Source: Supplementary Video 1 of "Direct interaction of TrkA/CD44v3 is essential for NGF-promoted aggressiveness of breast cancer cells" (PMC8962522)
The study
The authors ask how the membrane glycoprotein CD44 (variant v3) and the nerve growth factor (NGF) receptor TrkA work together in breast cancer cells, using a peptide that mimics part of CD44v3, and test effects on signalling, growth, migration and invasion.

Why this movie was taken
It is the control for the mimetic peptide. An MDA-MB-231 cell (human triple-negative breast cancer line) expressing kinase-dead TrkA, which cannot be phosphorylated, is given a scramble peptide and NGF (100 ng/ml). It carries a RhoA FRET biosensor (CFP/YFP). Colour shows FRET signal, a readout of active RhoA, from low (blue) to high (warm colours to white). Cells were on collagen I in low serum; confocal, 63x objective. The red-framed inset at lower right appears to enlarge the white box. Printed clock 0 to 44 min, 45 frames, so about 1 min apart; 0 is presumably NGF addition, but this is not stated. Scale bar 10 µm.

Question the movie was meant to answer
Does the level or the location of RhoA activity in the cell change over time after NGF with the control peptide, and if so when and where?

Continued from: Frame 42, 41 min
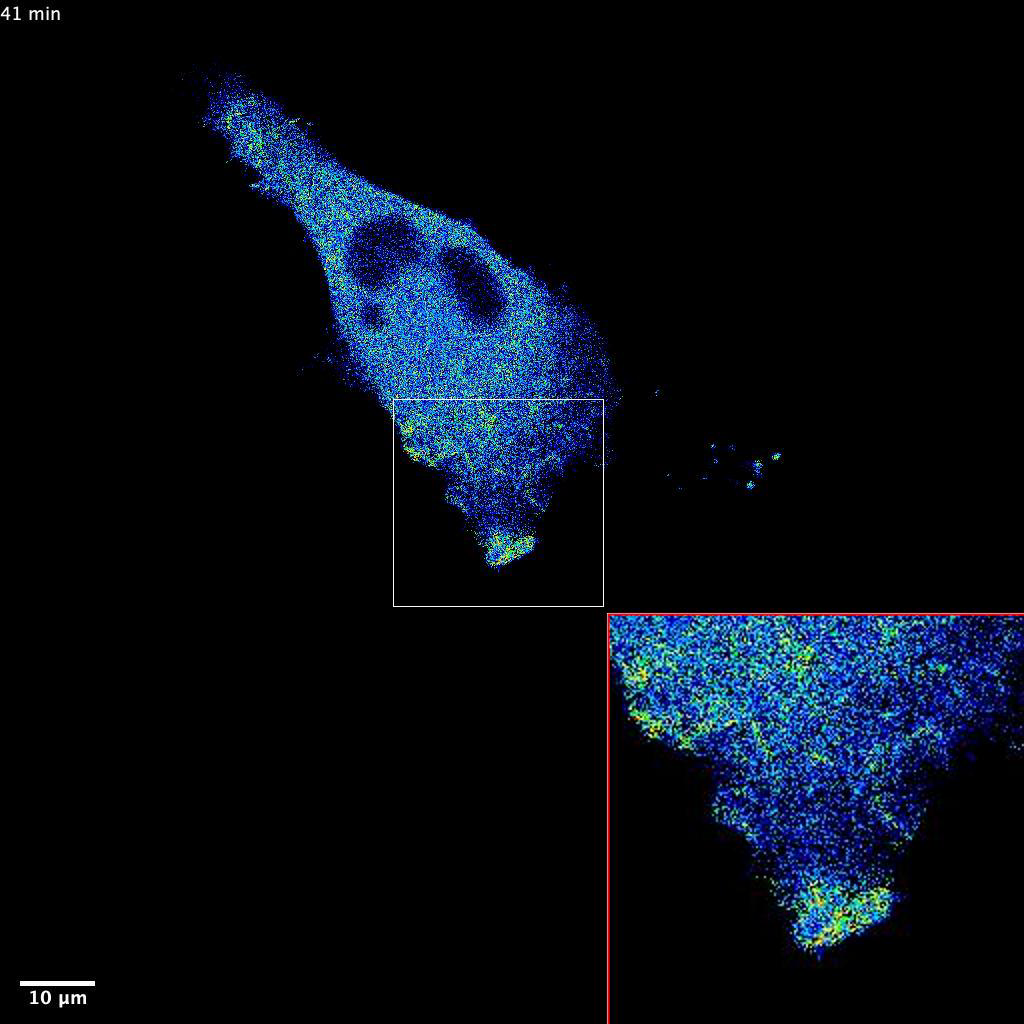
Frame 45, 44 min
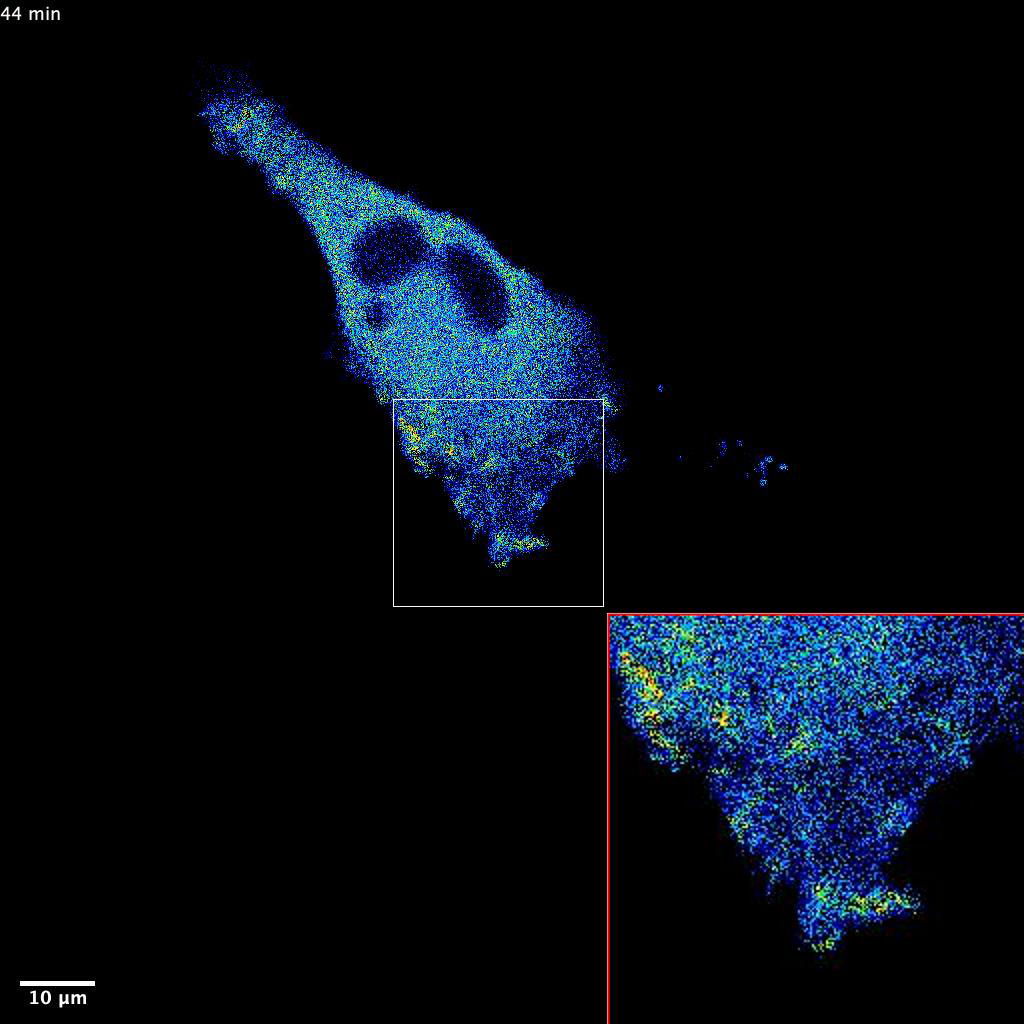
The cell splits its single active tip into two and lets RhoA activity drain from the tip while it flares at the shoulder. At 42 min the signal in the wedge-shaped end spreads and weakens. By 43 it sits on two separate points with a notch between them, and by 44 it runs mainly along a sideways arm reaching about 1.5 µm beyond the old corner, leaving only a small spot at the original tip. The tip as a whole is now back near its level of the first ten minutes, so the persistent zone has faded. Probably the cortex between two adhesive points retracts while one point grows; a sideways ruffle could look similar. The tip gains no length, and low-activity lamella widens the stalk into a cone.

Meanwhile the base shoulder flares to the strongest signal in the protrusion at 44 min, with spots further inside, about as bright as its flare at 39-40 min. The opposite end flares at 42-43 min and is fading by 44.

The cell body recovers from its slight dip and reads at most slightly above its starting level at 44 min, within the range it showed earlier, so this is no rise. Over the movie, RhoA activity mainly changes location, favouring the distal protrusion, most consistently from 19 to 37 min. Without a pre-NGF record, this one cell cannot show that NGF caused it.

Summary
RhoA switches on when GEFs load it with GTP. It drives actin assembly through formins and contraction through ROCK. Because TrkA's kinase is dead here, any NGF response should use a phosphorylation-independent route, probably CD44 and p115RhoGEF (PMC4496399), which the scramble peptide should leave intact.

At 0 min the broad cell already had RhoA hotspots on its borders. Over 1-6 min activity flickered along the boxed protrusion, then moved outward as the sides narrowed into a stalk (8-12 min), which pinched again at 14-15 min and refilled by 18. The tip flashed at 11 and 16 min, and from 19 min RhoA stayed active in the distal few micrometres, strongest at 21-22 min and most sharply confined at 35. It wavered from 36 min and faded at 42-44 min, as activity shifted to a side arm and shoulder. The tip advanced about 6-7 µm overall, more than half of it by 11 min. Meanwhile the margin beside the nuclei retracted and the opposite end extended, so the cell lost about 14% of its spread area and lengthened from about 57 to 72 µm, probably through adhesion-anchored actomyosin tension.

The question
The location of RhoA activity changes; its overall level shows no clear rise. Hotspots scattered around the border at 0 min give way to activity favouring the distal protrusion. There the tip signal, relative to the cell body, goes from about 0.6 in most of the first 15 min to about 0.85 through most of 19-35 min, with a peak near 1.2 at 22 min, and returns to 0.6 by 44 min. Base flanks and shoulders also flare, notably at 23-24, 27-28, 39-40 and 44 min, and the opposite end at 10-11 and 32-34 min, while the lateral border flares intermittently and ends smooth. The cell body stays within about 10% of its starting level.

The movie answers the question partly. It shows where and when activity moves, but one cell without a pre-NGF or no-NGF record cannot show that NGF caused it, and thickness could contribute if the map is not a ratio. Kinase-dead cells have active RhoA without NGF (PMC4496399). In the companion mimetic-peptide movie, whose clock starts at -30 min, a protrusion end also brightens for several minutes before time 0, so if 0 marks NGF, such an episode does not require it.

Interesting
1. The stalk pinches hard at 11 and 14-15 min and refills by 18 min, with only shallow narrowing later, while its tip gains little length. RhoA may squeeze the sides and then yield to Rac-driven lamella around an adhesive tip. Fairly sure of the early shape cycle, unsure of its cause. Image RhoA and Rac1 sensors with paxillin, faster than once a minute, and inhibit ROCK.

2. The margin beside the nuclei withdraws 6-7 µm between 23 and 29 min without strong RhoA hotspots. Tension from elsewhere, or adhesion loss, may retract it. Sure of the retraction, unsure of the mechanism. Combine myosin and adhesion markers with traction microscopy or laser cutting.

3. The cell shows two large sensor-excluding ovals, separated by cytoplasm throughout, and a smaller third one, faint at the start and clearer later. It may be binucleate after failed cytokinesis, a RhoA-dependent step, with a micronucleus or vacuole; a lobed nucleus is possible. Low confidence. Stain DNA and lamin, and compare binucleation with and without the sensor and kinase-dead TrkA.

